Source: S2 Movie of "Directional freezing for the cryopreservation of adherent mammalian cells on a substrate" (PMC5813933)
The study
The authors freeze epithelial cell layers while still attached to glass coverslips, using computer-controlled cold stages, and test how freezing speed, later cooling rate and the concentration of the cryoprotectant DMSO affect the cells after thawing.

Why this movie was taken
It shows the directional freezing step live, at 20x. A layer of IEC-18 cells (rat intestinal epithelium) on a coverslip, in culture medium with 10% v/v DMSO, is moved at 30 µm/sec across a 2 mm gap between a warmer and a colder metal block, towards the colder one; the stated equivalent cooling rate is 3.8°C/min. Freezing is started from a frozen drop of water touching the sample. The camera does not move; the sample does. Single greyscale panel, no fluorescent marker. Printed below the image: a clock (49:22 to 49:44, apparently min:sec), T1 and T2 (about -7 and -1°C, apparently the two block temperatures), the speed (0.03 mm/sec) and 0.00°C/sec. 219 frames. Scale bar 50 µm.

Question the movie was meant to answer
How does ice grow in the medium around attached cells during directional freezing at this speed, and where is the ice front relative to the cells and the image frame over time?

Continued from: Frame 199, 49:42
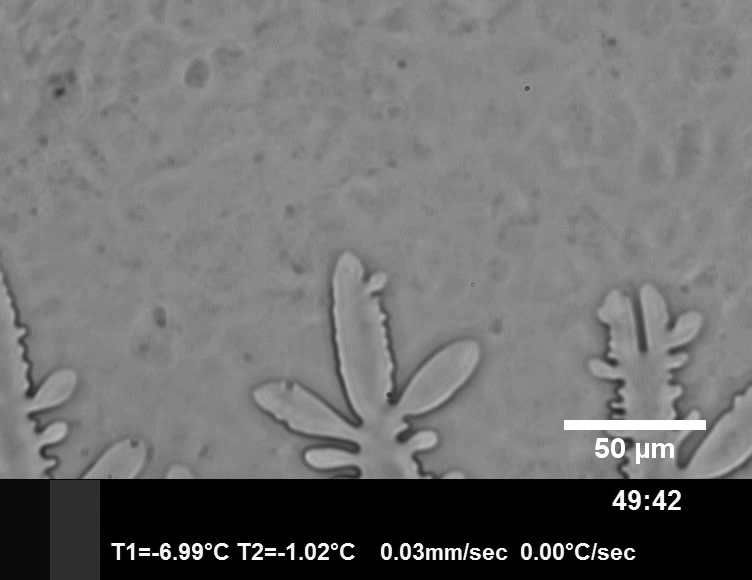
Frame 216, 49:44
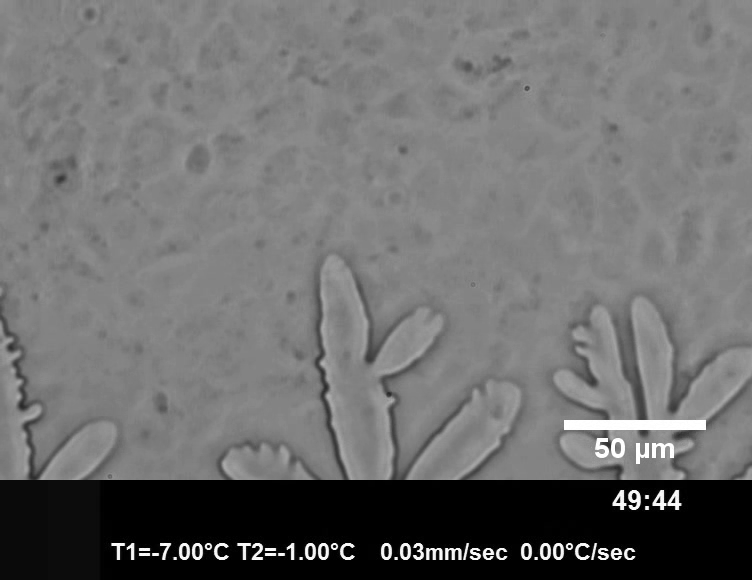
The ice front ends the movie still in step with transport: as the cell sheet moves about 30 µm toward the cold, the middle tip stays within 1 µm along the gradient and keeps its tilt. The split third dendrite instead falls back 4–5 µm. Its twin lobes keep competing and neither wins, probably because they share rejected salt and DMSO; the liquid groove between them stays open and lengthens to about 40 µm.

The middle dendrite's bud becomes an arm, gaining about 27 µm at nearly 60° to the trunk. The older arm below gains about 19 µm and overgrows a small dark body without pushing it; its smooth tip then turns blunt and scalloped. That supports obstacles seeding lobes, although the newer arm also notches with no clear body.

Warmer-side cells remain in unfrozen liquid with recognisable outlines. Over the movie, ice overgrew or grew around the attached material it met without visibly displacing it; whether the cells shrank or froze internally remains unresolved.

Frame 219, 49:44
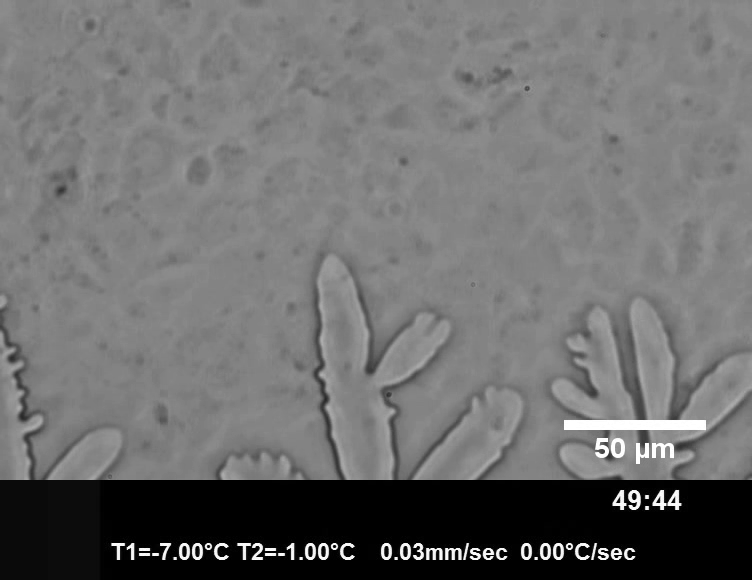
The system keeps the same balance over this very short interval: the cell sheet moves about 4 µm toward the cold, and the middle ice tip grows over new cells by nearly the same amount, holding its place along the gradient. The twin lobes of the third dendrite almost keep pace too, and the groove between them stays open, so neither lobe has yet closed it off or won. Salt and DMSO rejected from both sides probably still keep that liquid from freezing.

The middle dendrite's upper side arm extends about 3 µm, but the older arm below it gains only 1–2 µm, consistent with slower growth in more concentrated liquid farther behind the front. The dark body within that older arm's outline travels with the sheet, supporting overgrowth of attached material rather than pushing. Cells on the warmer side remain unfrozen with recognisable outlines. The final frames add no evidence of shrinkage or intracellular ice.

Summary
IEC-18 cells stay attached to glass while the stage carries them toward the cold block. Water in the medium joins existing ice, which rejects salt and DMSO; the enriched liquid probably destabilises the front into dendrites. At 49:22, two dendrites about 130 µm apart were already in view, and one tip soon divided as it passed a dark body. Until 49:44, tips grew over new cells about as fast as the sheet moved, each probably following a near-constant temperature. Throughout, they grew roughly 10° to the same side of the transport direction, with side arms at roughly 55–60°, as a common crystal lattice would predict. From 49:25 to 49:27, competing lobes won or fell behind. From 49:33 to 49:37, tips and arms met attached bodies, overgrew or enclosed them without pushing them, and often branched nearby. Side branching and tip splitting continued from 49:39 to 49:44. Cells in liquid ahead and between dendrites kept their outlines; one group near the front changed by no more than about 1% in width from 49:31 to 49:34. Cell thickness is not visible, so volume loss, intracellular ice and survival cannot be judged.

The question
The movie answers the front's geometry clearly, but the cell relationship only partly. Ice grows as separate, tilted dendrites with liquid channels between them. From 49:22 to 49:44, leading tips remain slightly below mid-frame while the sheet travels roughly 380 µm. The middle dendrite creeps about 20 µm toward the warm side, mostly from 49:33 to 49:42; the left-hand one gains about 15 µm before leaving. The third gains about 8 µm, then loses most of it once its tip splits. The front is thus almost stationary in the frame and advances across the cells. The companion 10x movie agrees: its tips hold within about 10 µm over 590 µm of travel. Frames at 49:27 and 49:34 show ice passing attached bodies. Depth relative to flat cells is unresolved. Scale bar and clock give about 17 µm/s here and 20 in the 10x movie, not 30, so absolute rates need calibration.

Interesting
1. Dendrites tens of micrometres apart share a tilt and arm angles, and the 10x movie shows the same lean. They may descend from one seeded crystal, so crystal orientation could influence which cells ice reaches first. I am fairly confident of the shared orientation, less of common parentage. In other freezing solutions, ice whose fast axis is misaligned with the gradient also drifts sideways and branches toward the warm side [PMC10266019]. Polarised-light imaging and repeated seeding would test this.

2. Lobes often emerge where ice meets attached bodies (49:22–49:23, 49:34, 49:39), yet some encounters cause no split and some splits have no visible body. Cell relief might seed branches by blocking ice or trapping solute. My confidence is moderate for compact bodies, low for flat cells. Compare branching over bare glass, flat cells and fixed beads.

3. Liquid channels near the tips are wide enough to hold several cells, so neighbours may briefly experience different histories: early ice cover or lingering concentrated liquid. In the 10x movie, side arms narrow these channels to thin seams within a few hundred micrometres behind the front, so the difference may last only seconds for most cells. Different cell fates are a guess. Volume and viability dyes, three-dimensional imaging and mapping survival after thaw onto the ice pattern would test it.

